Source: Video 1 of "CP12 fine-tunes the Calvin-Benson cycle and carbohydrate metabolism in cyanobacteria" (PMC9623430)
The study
The authors examine how the small regulatory protein CP12, which can bind the Calvin-Benson cycle enzymes GapDH2 and PRK, acts in living cells of the cyanobacterium Synechocystis sp. PCC 6803.

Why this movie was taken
To follow the two enzymes in live cells on agar during a change of illumination. Top row: cells with eYFP-tagged GapDH2; bottom row: cells with eYFP-tagged PRK. Left: eYFP alone (yellow); right: eYFP plus chlorophyll fluorescence (Chl, red). The labels name no cp12 deletion, so the background is probably wild type, but this is not stated. Confocal microscope. Per the methods, cells were lit for 5 min, then imaged every 10 s for 300 s in darkness, then every 0.47 s after the lamp was switched on again. A clock in seconds is printed bottom left; the first and last usable frames both read 0 s, so the file may loop. The circle at top right is unexplained; it may mark the lamp state. No scale bar.

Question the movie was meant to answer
How is each tagged enzyme distributed inside the cells, and does this depend on illumination over time?

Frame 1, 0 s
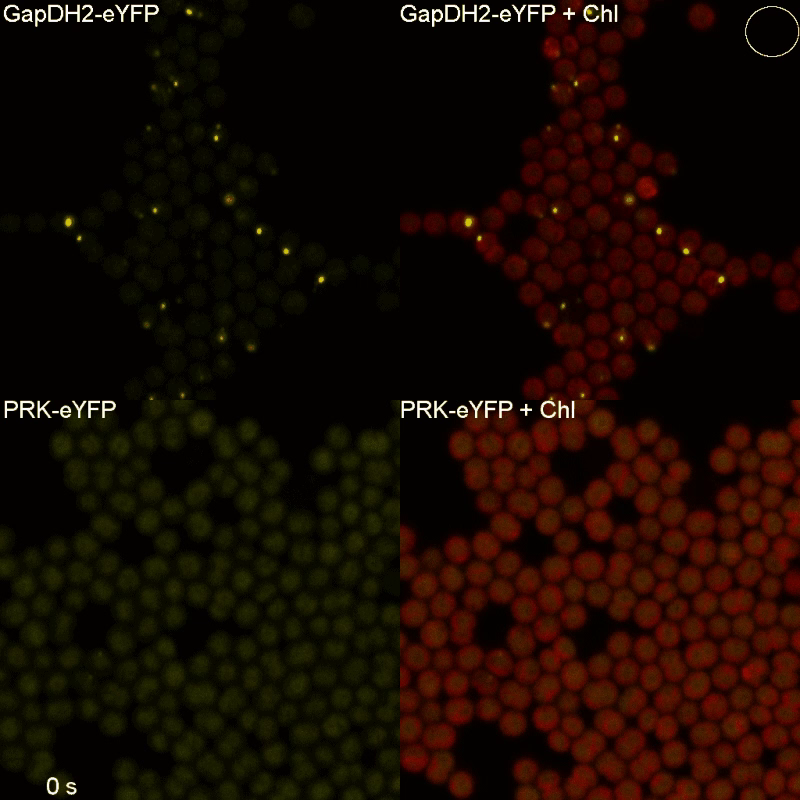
Synechocystis fixes carbon by coupling thylakoid photosynthesis, which supplies ATP and NADPH, to the Calvin-Benson cycle in the cytoplasm. GapDH2 spends NADPH to make triose phosphate, and PRK spends ATP to regenerate the CO2 acceptor RuBP. From other work, oxidised CP12 binds both enzymes in darkness, helped by a low NADPH/NADH ratio, and holds them inactive; light reverses this within minutes or less. The experiment asks whether such switching also relocates the enzymes.

At clock 0 s the two enzymes are arranged very differently. PRK-eYFP spreads through the cell interior in nearly every cell, inside a rim of chlorophyll that marks the peripheral thylakoids, as expected for a soluble cytoplasmic enzyme; paired cells are dividing or recently divided. GapDH2-eYFP is faint and diffuse in most cells, but a minority hold one intense, compact spot, often near the cell edge. These spots could be regulated assemblies or aggregates of the tagged protein, and one optical plane would miss spots lying above or below it. PRK shows no matching bright spots, so nothing here suggests that most of it is gathered into large GapDH2 bodies, though dispersed small complexes would look diffuse. The empty circle may mean the lamp is off, but one frame cannot show a light response.

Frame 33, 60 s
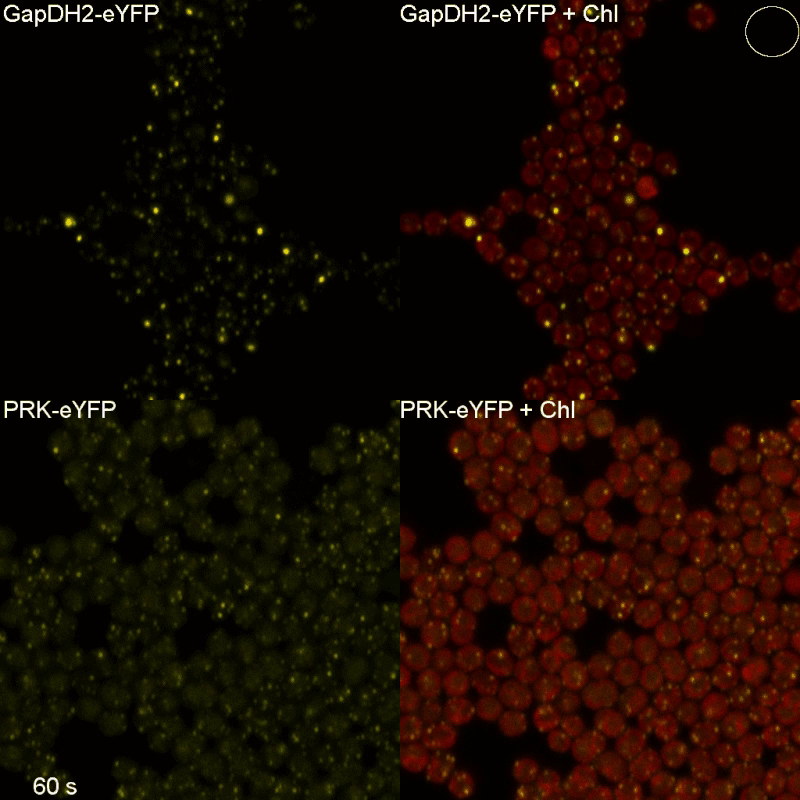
Both Calvin-Benson enzymes are condensing out of the cytoplasm, GapDH2 first. A few small GapDH2-eYFP foci appear by 10 s, many cells have them by 20 s, and by 60 s most cells hold several while their diffuse signal has faded. PRK-eYFP is still almost uniform at 20 s; a few cells form foci by 30 s, about 30% have one by 40 s and nearly 80% by 60 s, though much PRK stays diffuse and timing differs between neighbours. Total fluorescence per cell stays constant and the change is too fast for new synthesis, so existing protein must be relocating.

If the empty circle means darkness, loss of photosynthetic NADPH and oxidation of CP12 probably drive it. In vitro, CP12 binds GapDH before recruiting PRK, which fits this order, but the strains were imaged separately and may differ in detectability. One complex is tiny, so each focus must cluster many; shared foci and CP12 dependence are untested here.

The bright GapDH2 spots present at the start also take part: about a third of them brighten 1.4- to 3-fold, several already by 10 s. The very brightest look steady, but they are at the display ceiling. At least some of these spots therefore recruit enzyme like the new foci rather than being inert aggregates.

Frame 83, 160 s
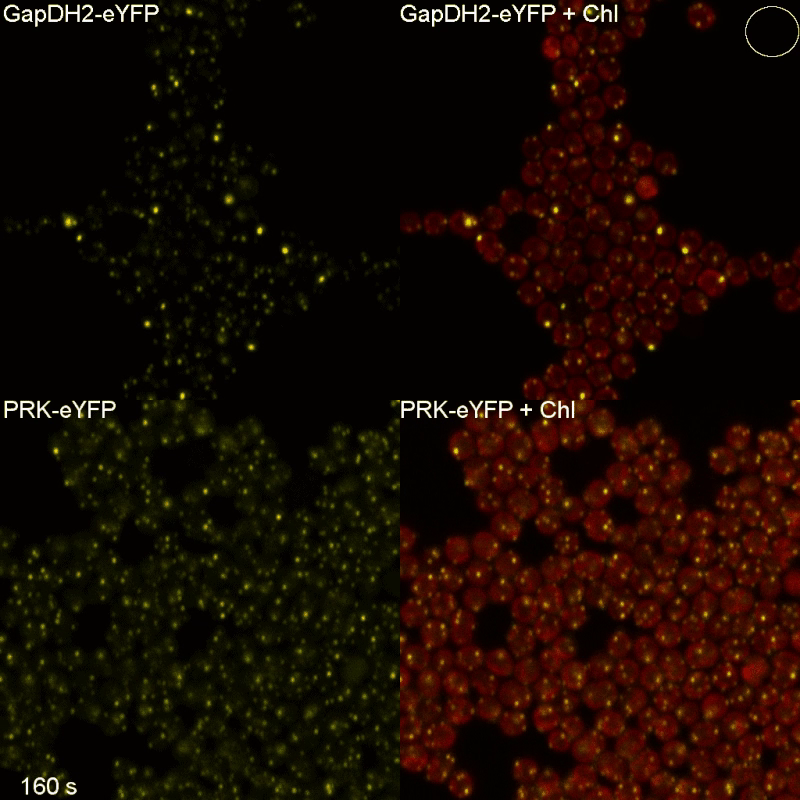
PRK is still leaving the cytoplasm for foci, while GapDH2 has nearly finished and changes little after 60 s. PRK-eYFP foci brighten and appear in most of the cells that were still diffuse, with most of the gain by about 110-120 s and only slight change afterwards. The diffuse PRK signal dims as the foci grow, which photobleaching alone would not produce, so free enzyme is being gathered up. Some PRK remains diffuse, and a few cells still lack clear foci in this plane.

The lag still fits PRK joining after CP12 has bound GapDH2, although PRK's own oxidation or a larger free pool could also slow it. The plateaus probably reflect depletion of bindable enzyme or a balance between joining and leaving.

Cells keep several small foci, many holding their positions, with no obvious merging into one body, so they may be anchored or confined by crowded cytoplasm and thylakoids. If this is darkness, clustering could store inactive enzyme ready for release; activity is not measured here.

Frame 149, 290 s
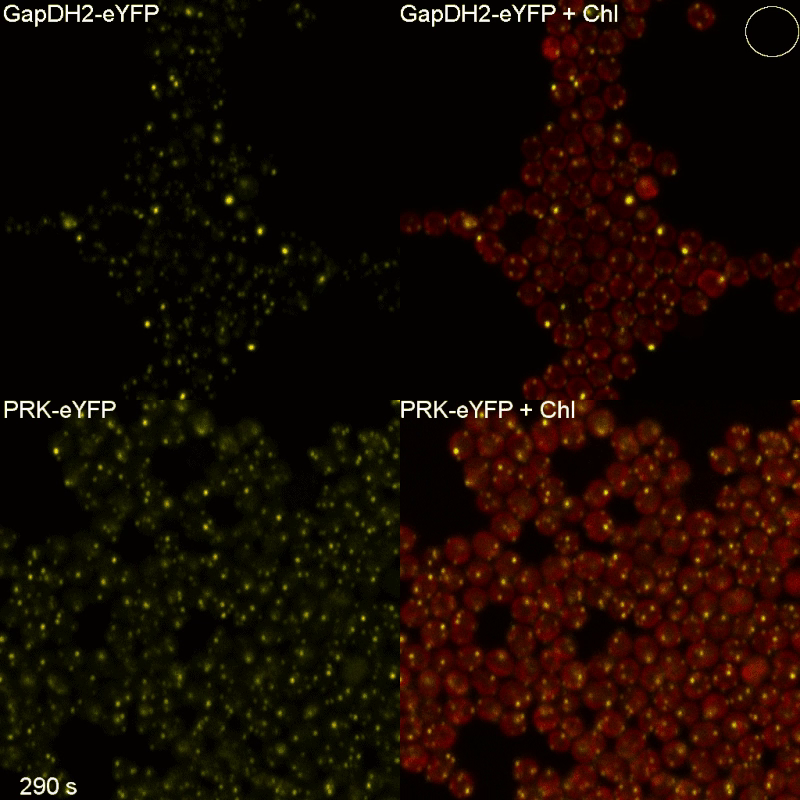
Both enzymes have reached a lasting clustered state. From 160 to 290 s, GapDH2 and PRK foci persist, most of the brighter ones in the same place within their cells, with little further gain. The diffuse PRK signal remains low but visible, so part of the pool stays free or in assemblies too small to resolve. Constant foci do not mean frozen ones, since molecules could be exchanging with the cytoplasm unseen.

The foci do not collapse into one large body per cell, which still fits anchoring or confinement. PRK does drift slightly that way: the faintest foci weaken, the brighter ones gain a few per cent, and the number detected falls by about a tenth. Slow ripening, with enzyme passing from small to large foci, would give this. Some intense GapDH2 spots dim and others brighten; the chlorophyll rims of that strain have sharpened since 0 s, so a change of focal plane probably explains part of it.

The clock's 10 s steps up to 290 s match the dark series, making the empty circle very probably "lamp off". The clusters thus appear to last as long as darkness does; whether light dissolves them is not yet shown.

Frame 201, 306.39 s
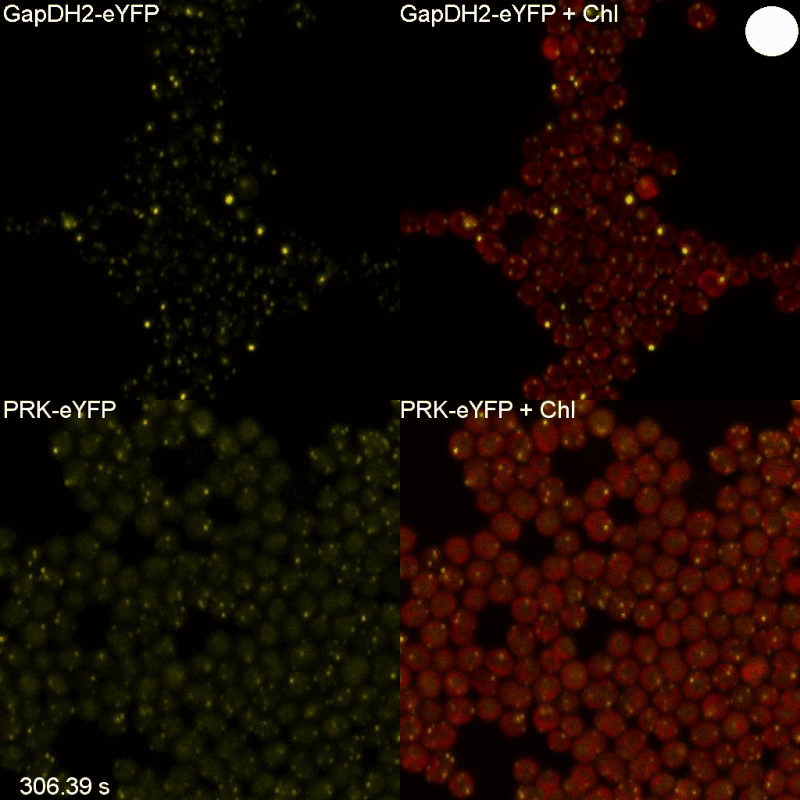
Light is now releasing PRK back into the cytoplasm within seconds, while GapDH2 stays clustered. The circle fills at 300 s, which supports reading it as the lamp. PRK foci are still intact at about 301 s and weaken from roughly 302 s; by 306 s they have lost about 60% of their signal, although around two thirds of cells still hold a visible focus. They fade largely in place as the diffuse PRK signal recovers and the total stays constant, so the enzyme is dispersing rather than bleaching. Some cells are already clear while neighbours keep bright foci, so cells respond at different rates. GapDH2 foci dim by only about 5%.

PRK thus joined last and leaves first. Photosynthetic electron flow probably reduces thioredoxin, then CP12 or PRK itself, while NADPH rises. In plant CP12, the disulfide involved in PRK binding is reduced more easily than the one for GapDH; in Synechocystis, PRK's own regulatory disulfide stays close to thioredoxin while CP12's C-terminal one is held more oxidised [PMC13214033]. Both would fit this order. CP12's redox state is not shown, and the enzymes were imaged in separate strains.

Release this much faster than assembly could restore RuBP regeneration promptly, though activity is unmeasured.

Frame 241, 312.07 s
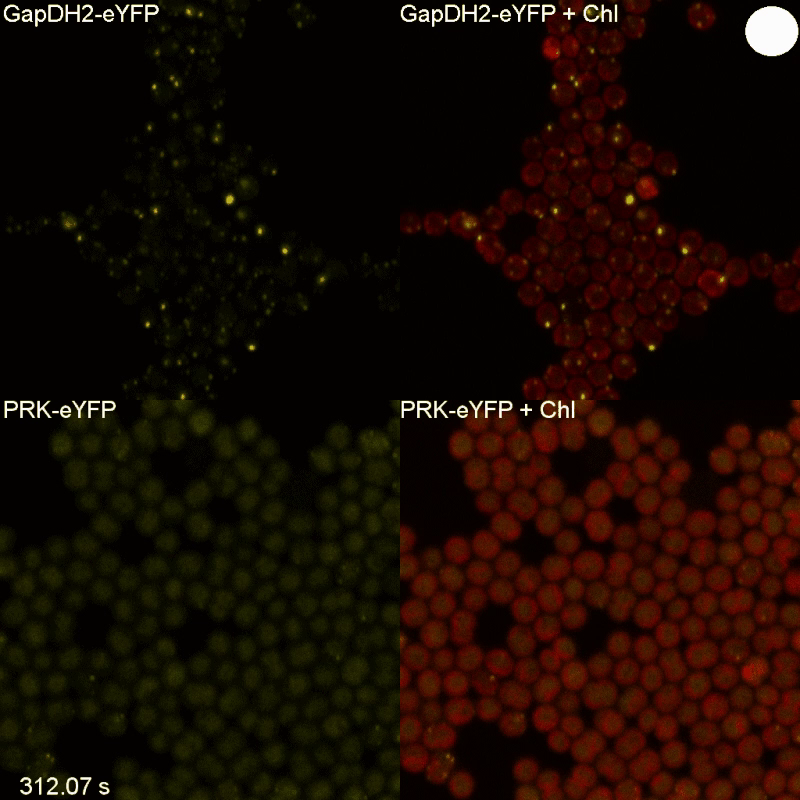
PRK has now almost completely returned to the cytoplasm, and GapDH2 is beginning to follow. PRK-eYFP foci go on fading in place, and the share of cells with a visible focus drops from about two thirds at 306 s to under a tenth at 312 s, leaving a nearly even signal inside the cells. Cells differ by a few seconds, most losing half their focus signal 4 to 9 s after lamp onset. A pool that took about two minutes to gather thus disperses within roughly 12 s of light, far faster than cells could make new enzyme. In pea leaves the soluble complex also comes apart in under a minute of high light [PMC3906501].

Many small GapDH2 foci dim progressively, to a little over half of their dark signal, as a faint diffuse signal appears in some cells, so GapDH2 is probably dissociating too, only later; bleaching may contribute. The most intense spots have dimmed less, which could mean that larger assemblies empty more slowly or that some are light-insensitive aggregates.

This staggered release fits PRK leaving first, with GapDH2-CP12 contacts loosening later, perhaps as CP12 reduction proceeds and NADPH rises, though neither is measured here.

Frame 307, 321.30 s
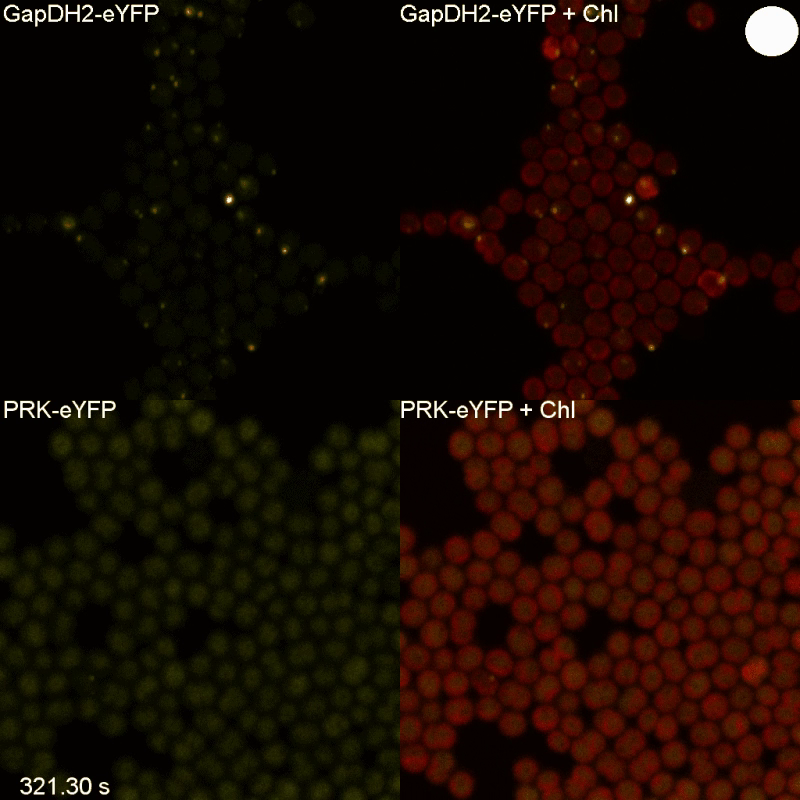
GapDH2 has now followed PRK back into the cytoplasm. Its small foci reach half their dark signal at about 313 s, still dot many cells at 315 s, then fade in place, and by about 320 s most are gone. As they fade, whole cells become visible by diffuse GapDH2-eYFP, which climbs from a little over half of its pre-dark level at 312 s to about 85%; bleaching cannot produce that, so the enzyme is dissociating. PRK's last foci also dissolve in most lagging cells, leaving its signal nearly even.

GapDH2 release therefore trails PRK's by about 7 s at the halfway point and about 11 s at near-completion: the enzyme that clustered last is released first. This fits light first breaking the PRK link and then the GapDH2-CP12 link, probably as CP12 becomes further reduced and the NADPH/NADH ratio rises, though separate strains and unmeasured redox leave that inferred.

Most of the intense GapDH2 spots are also dimming, many to about half or less of their dark brightness, so they hold releasable enzyme and simply empty later. The brightest one does not dim visibly, but it is at the display ceiling, so a modest loss would not show.

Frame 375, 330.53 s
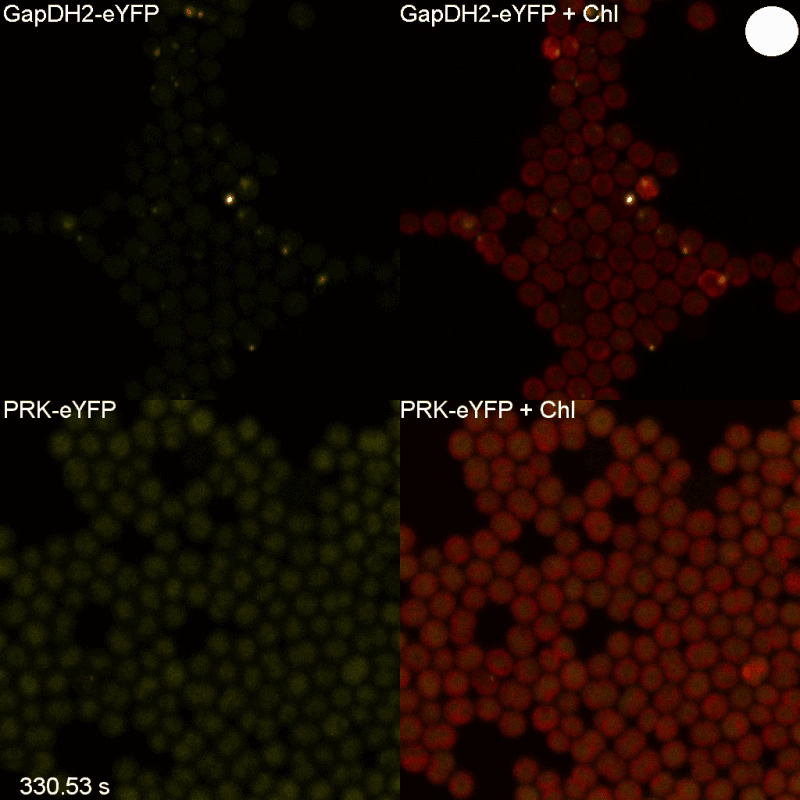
Both enzymes are settling back into their light state, with GapDH2 finishing its release. The weak GapDH2-eYFP foci left at 321 s fade gradually, and by 330 s most cells show only diffuse enzyme, at about 90% of its pre-dark level. Most of the intense spots dim as well, many losing half or more of their signal in these nine seconds. Bleaching does not explain that, because the diffuse enzyme under the same illumination does not fall, so these larger assemblies are probably still releasing GapDH2; they hold too little of the total to raise the cytoplasmic signal much. PRK is already redistributed and barely changes, apart from a last faint focus that weakens further.

About 30 s of light has thus largely undone the clustering built up in darkness, consistent with CP12 being mostly reduced while photosynthesis runs; in other work about 59% of its C-terminal cysteine pair is reduced in light against 17% in darkness [PMC13214033]. Its redox state is not measured here.

A few intense GapDH2 spots remain. The brightest is at the display ceiling, so its steadiness is uninformative, but its cell has weak chlorophyll without a clear rim. Several others lie in cells with unusually strong chlorophyll signal. Both kinds of cell may be stressed and poorly able to respond to light.

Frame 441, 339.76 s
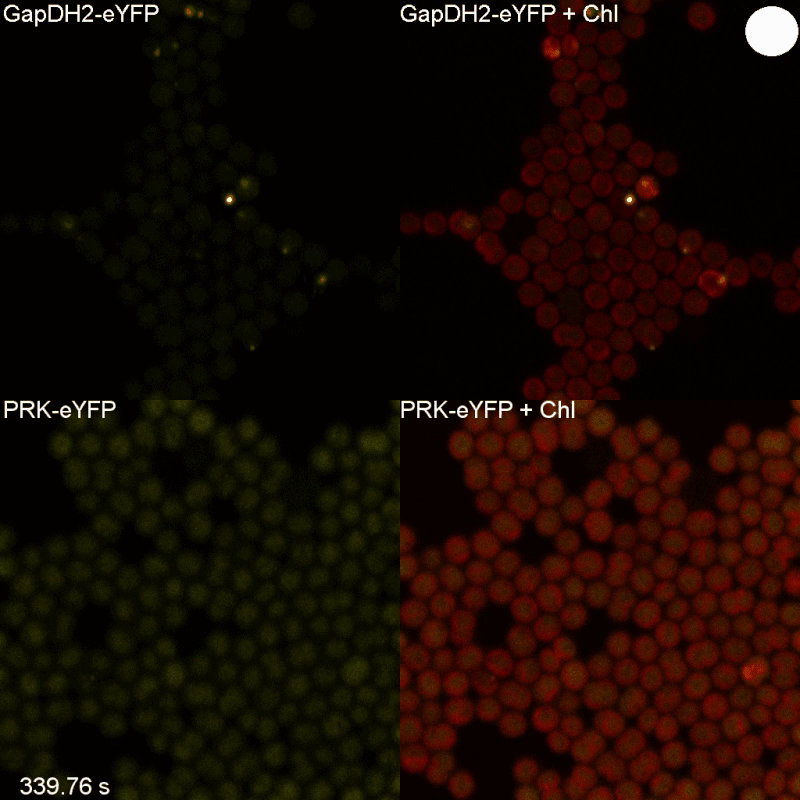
Both enzymes are now essentially in their light state, with only the last traces of GapDH2 clustering still declining. PRK-eYFP stays nearly even inside the cells, and no new foci form. Its slight overall dimming is probably bleaching from rapid imaging, since no PRK gathers elsewhere.

The few weak GapDH2-eYFP foci left at 330 s fade almost out, and most brighter spots, including a small one near the colony's lower edge, also dim gradually. The diffuse GapDH2 signal falls by only a few per cent over the same time, so bleaching accounts for a minor part of the spot loss and slow release probably for the rest. The enzyme still held in spots is too little to raise the diffuse signal visibly.

This plateau fits photosynthesis keeping enough CP12 reduced and NADPH high enough to prevent reassembly, though neither is measured. A handful of intense GapDH2 spots outlasts about 40 s of light, mainly in cells with unusually strong or weak chlorophyll. They may be aggregates, slowly exchanging assemblies, or foci in cells whose photosynthesis cannot drive release.

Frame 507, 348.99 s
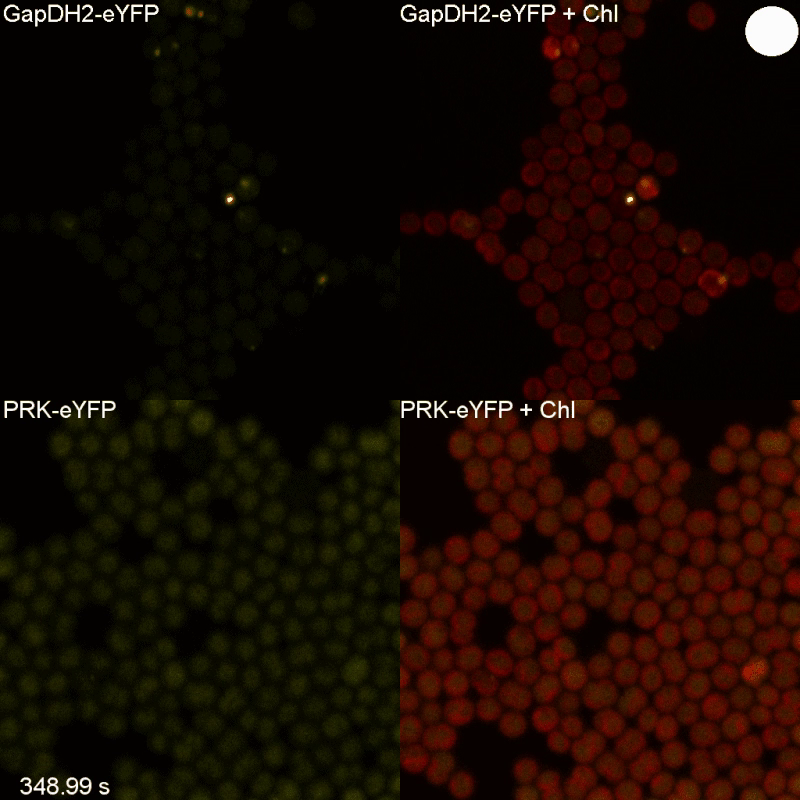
Both enzymes hold their light state after about 49 s of illumination. PRK-eYFP stays nearly even inside the cells and GapDH2-eYFP stays faint and diffuse in most of its cells. No foci re-form, so the dispersal is not a brief response to lamp onset. This fits photosynthesis keeping enough CP12 reduced to stop it bridging the enzymes, although neither redox state nor CP12 is observed.

The remaining change is a slow fade. The diffuse GapDH2 and PRK signals drift down by a few per cent or less, as expected from bleaching. Several leftover GapDH2 spots weaken much more, including the small one at the colony's lower edge, which roughly halves. Others nearby, in cells with unusually strong chlorophyll, do not fade at all under the same imaging, so the weakening ones are probably still releasing enzyme slowly. The brightest spot, still at the display ceiling, and a few others persist outside the rapidly light-reversible pool, perhaps as aggregates or in cells unable to respond.

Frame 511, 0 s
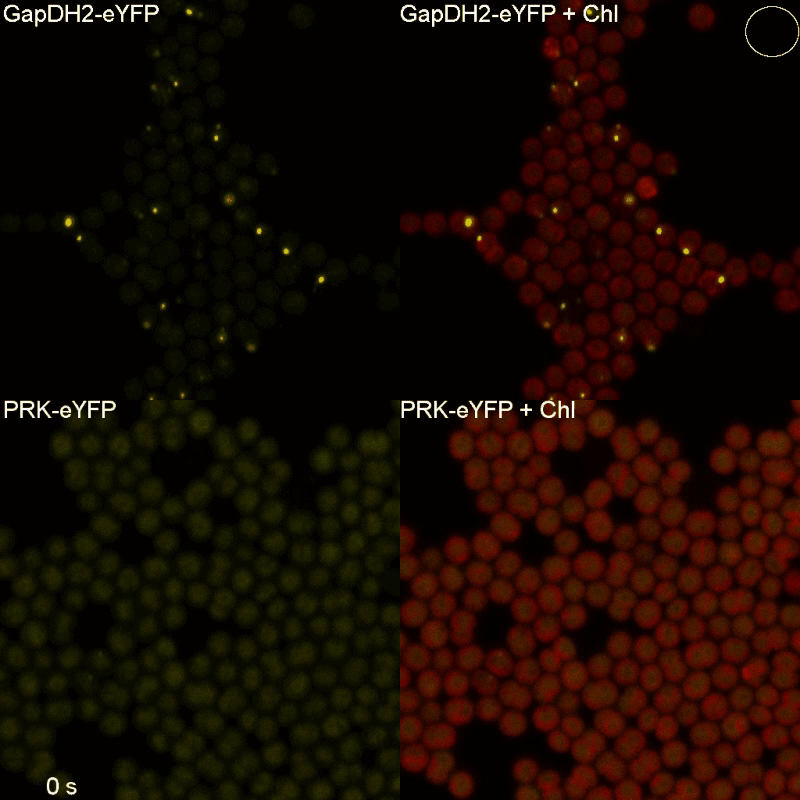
The cells have not re-formed GapDH2 spots: the clock returns to 0 s and the lamp marker empties, so the movie has restarted with the same cells before darkness. This allows a before-and-after comparison. PRK-eYFP is nearly even inside the cells at both ends, so its clustering is close to fully reversible, consistent with CP12 releasing it in light.

GapDH2 is diffuse in most cells at both ends, but its intense spots differ. Nearly twenty mark the pre-dark colony; after 49 s of renewed light only about three of these stay prominent. The large one in the cell chain had already faded during darkness, when the chlorophyll rims sharpened, so a focus shift probably took part there. Most others stayed bright to the end of darkness and were lost only in light, while rim sharpness no longer changed. Most of the intense spots are therefore light-reversible GapDH2 assemblies that empty more slowly than the small foci, not permanent aggregates. Why they were present at 0 s after illumination is not shown; clustering may already have begun, or the earlier light may not have cleared them. The brightest late spot was only about half as bright, and hazier, at the start.

